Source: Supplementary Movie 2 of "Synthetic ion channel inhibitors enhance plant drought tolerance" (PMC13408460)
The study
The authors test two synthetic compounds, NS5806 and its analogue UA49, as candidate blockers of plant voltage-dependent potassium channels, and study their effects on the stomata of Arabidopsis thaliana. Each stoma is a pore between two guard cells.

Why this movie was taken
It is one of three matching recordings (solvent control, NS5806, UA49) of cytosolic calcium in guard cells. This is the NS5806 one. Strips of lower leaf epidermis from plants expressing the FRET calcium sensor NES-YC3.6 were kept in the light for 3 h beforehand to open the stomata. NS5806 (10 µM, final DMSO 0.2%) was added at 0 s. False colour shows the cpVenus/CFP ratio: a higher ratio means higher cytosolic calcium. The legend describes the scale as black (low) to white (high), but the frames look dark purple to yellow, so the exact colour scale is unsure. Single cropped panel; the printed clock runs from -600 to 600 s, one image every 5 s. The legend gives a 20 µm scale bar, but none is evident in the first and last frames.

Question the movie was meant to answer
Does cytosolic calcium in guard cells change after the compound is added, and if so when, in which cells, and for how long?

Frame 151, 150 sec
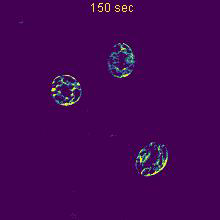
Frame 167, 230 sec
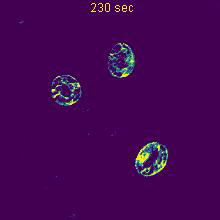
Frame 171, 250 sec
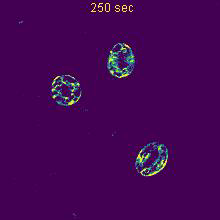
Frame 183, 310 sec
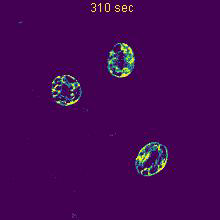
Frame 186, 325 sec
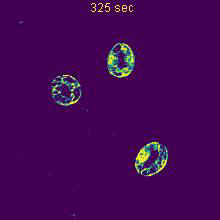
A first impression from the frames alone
Separate calcium transients merge into a lasting elevation within ten minutes of NS5806. The frames show brief rises in single cells (uppermost from 75 s, lowermost from about 195 s). Repeated peaks follow in the lowermost cell facing the left stoma, near 230, 270, 325 and 410 s, with shallower troughs after about 385 s. From about 470 s both pairs are broadly high, and they stay so to 600 s. Nothing similar occurs in the 600 s before addition. According to the notes, the solvent recording has brief transients but no lasting rise. The change from oscillation to plateau suggests a progressive shift in the balance between entry or release and clearance, rather than one triggered burst. Which side fails is inference: voltage-driven entry, store release, or loss of pump energy. NS5806 is an acidic diaryl urea, a class in which some members carry protons, so uncoupling is a speculative alternative to K+-channel block.

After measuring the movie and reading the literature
Calcium spikes climb onto a lasting calcium rise
After NS5806, calcium rises and stays high in four of six guard cells filmed, with clear separate spikes first in two of them; the paper already reports the lasting rise and plots a similar spiky climb without discussing it.

The movie cannot show why calcium rises: no voltage, pump, pH or raw-channel data come with it, and spike decay could not be measured on clipped colours. What it shows is the course.

After NS5806, four of six guard cells (the uppermost and lowermost stomata) pass from a quiet calcium signal to a lasting high one. The reader's timings are accurate. In the lowermost cell facing the left stoma, spikes peak at 230, 270, 325 and 410 s; the signal is back at baseline at 290 s, stops at a raised trough at 370 s, and never falls far after 400 s. The uppermost left cell behaves likewise. The other two rise with only partial returns. Spikes followed by merger is thus clear in two of four.

The lasting rise is biological. It occurs in six of six UA49 cells and none of six solvent cells; the left stoma in the same field stays flat; partner cells are uncorrelated in all three pairs; drift is at most 0.4 pixel. Early spikes alone cannot be credited to the compound, because solvent cells spike too, in one stoma more strongly. Small peaks and two shared steps also precede addition.

By 470 s about a fifth of the pixels are clipped. The floor still rises two- to fivefold in pixels that seldom clip, so the rise is not a display effect. Whether spiking truly dies down is undecided: whole-cell fluctuations shrink in three of four cells, those in unclipped pixels do not, but the latter also grow in the unresponsive stoma.

The paper has tests the reader lacked. EGTA abolishes the rise, ER calcium goes up, and mutants lacking inward K+ channels respond far less. This favours entry from outside over store release or failed ER pumping, and makes uncoupling unlikely. Against a simple story, those mutants keep a small response to NS5806, the voltage dye did not respond detectably to NS5806, and NS5806 opens other K+ channels in neurons.

The finding is in the source. Text and Fig. 5b report a rise lasting 30 min; Fig. 5h draws an NS5806 trace with a spike near 4 min, a partial fall and a climb to a plateau at 10-12 min, and Supplementary Fig. 11 shows similarly slow maxima. The text does not mention the spikes. What is left is description: asynchronous partners and one unresponsive stoma, from one movie. The raw CFP and Venus traces with voltage in the same cells would decide between growing entry and slowing clearance.

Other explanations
1. Loss of clearance or pump energy. For: trough floor rises (4 of 4 responding cells). Against: ER Ca2+ rises at the same time, opposite to failed ER pumping. Slower clearance at plasma membrane or tonoplast is not excluded; decay times were not measured because of clipping. About 12%.
2. Proton-carrying (uncoupler) action. For: other bisaryl ureas uncouple mitochondria by fatty-acid-activated proton transport. Against: no test of NS5806 found; no ABA-like depolarisation in DiBAC; strong kincless effect; no rise in pavement cells or root tips. About 5% as main cause.
3. pH effect on cpVenus, focus, lamp or drift. For: common steps before addition show that such disturbances occur. Against: left stoma in the same field stays flat; partners asynchronous; drift at most 0.4 px; the ER GCaMP line also responds. CFP and Venus channels are not supplied. About 3%.
4. Spontaneous oscillations. All six solvent cells have at least one peak with prominence of 26 or more, and one stoma has peaks up to 112. About 30% for the first isolated spikes; below 2% for the lasting rise.
5. Opening of other K+ channels: NS5806 opens TREK channels and hyperpolarises trigeminal neurons by 5.7 mV. Untested in guard cells; about 5%.

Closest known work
PMC13408460 (source, opened) is the nearest: same recording; lasting rise reported, spiky climb plotted. Left as new: only the description of per-cell course (asynchronous partners, one unresponsive stoma).
PMC9313475 (opened, passages): catechin gallates block guard-cell K+ channels and I_Ca and SUPPRESS NES-YC3.6 transients; same sensor, opposite outcome.
PMC6771588 (opened, passages): hyperpolarising pulses evoke single transients, ABA can evoke repetitive ones; no compound-driven plateau in the passages read.
PMC13150291 (opened, passages; commentary on Grenzi et al. 2026, itself not opened): apoplastic Ca2+ starts spontaneous oscillations, ER cycling maintains them; no plateau.
PMC13176460 (opened, passages): NS5806 opens TREK channels and hyperpolarises neurons; not plants.
PMC10452527 (opened, passages): bisaryl ureas and proton transport; NS5806 not in the passages returned.
PMC7312177 (abstract only): unregulated hyperpolarisation-activated Ca2+ channels would leak Ca2+ continuously.

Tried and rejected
Tested: drift, repeated frames, clipping, common steps, pair synchrony. Clipping does not create the floor rise. That clipping alone makes the plateau look smooth was considered and is left undecided (see details). A strict 'spikes first, plateau after' order is rejected as a rule: clear in 2 of 4 NS5806 cells; in UA49 a single transient with return in 2 of 6, the others going more or less straight up. UA49 is not uniformly lasting at peak level: two cells decline late (floor 176 to 132 and 143 to 123, still above baseline), and in one UA49 cell the few unsaturated pixels (9) end below their baseline (115 to 70). Automatic segmentation in the solvent movie merged two stomata with background; ROIs were redrawn. No paper showing NS5806 to be a protonophore was found.

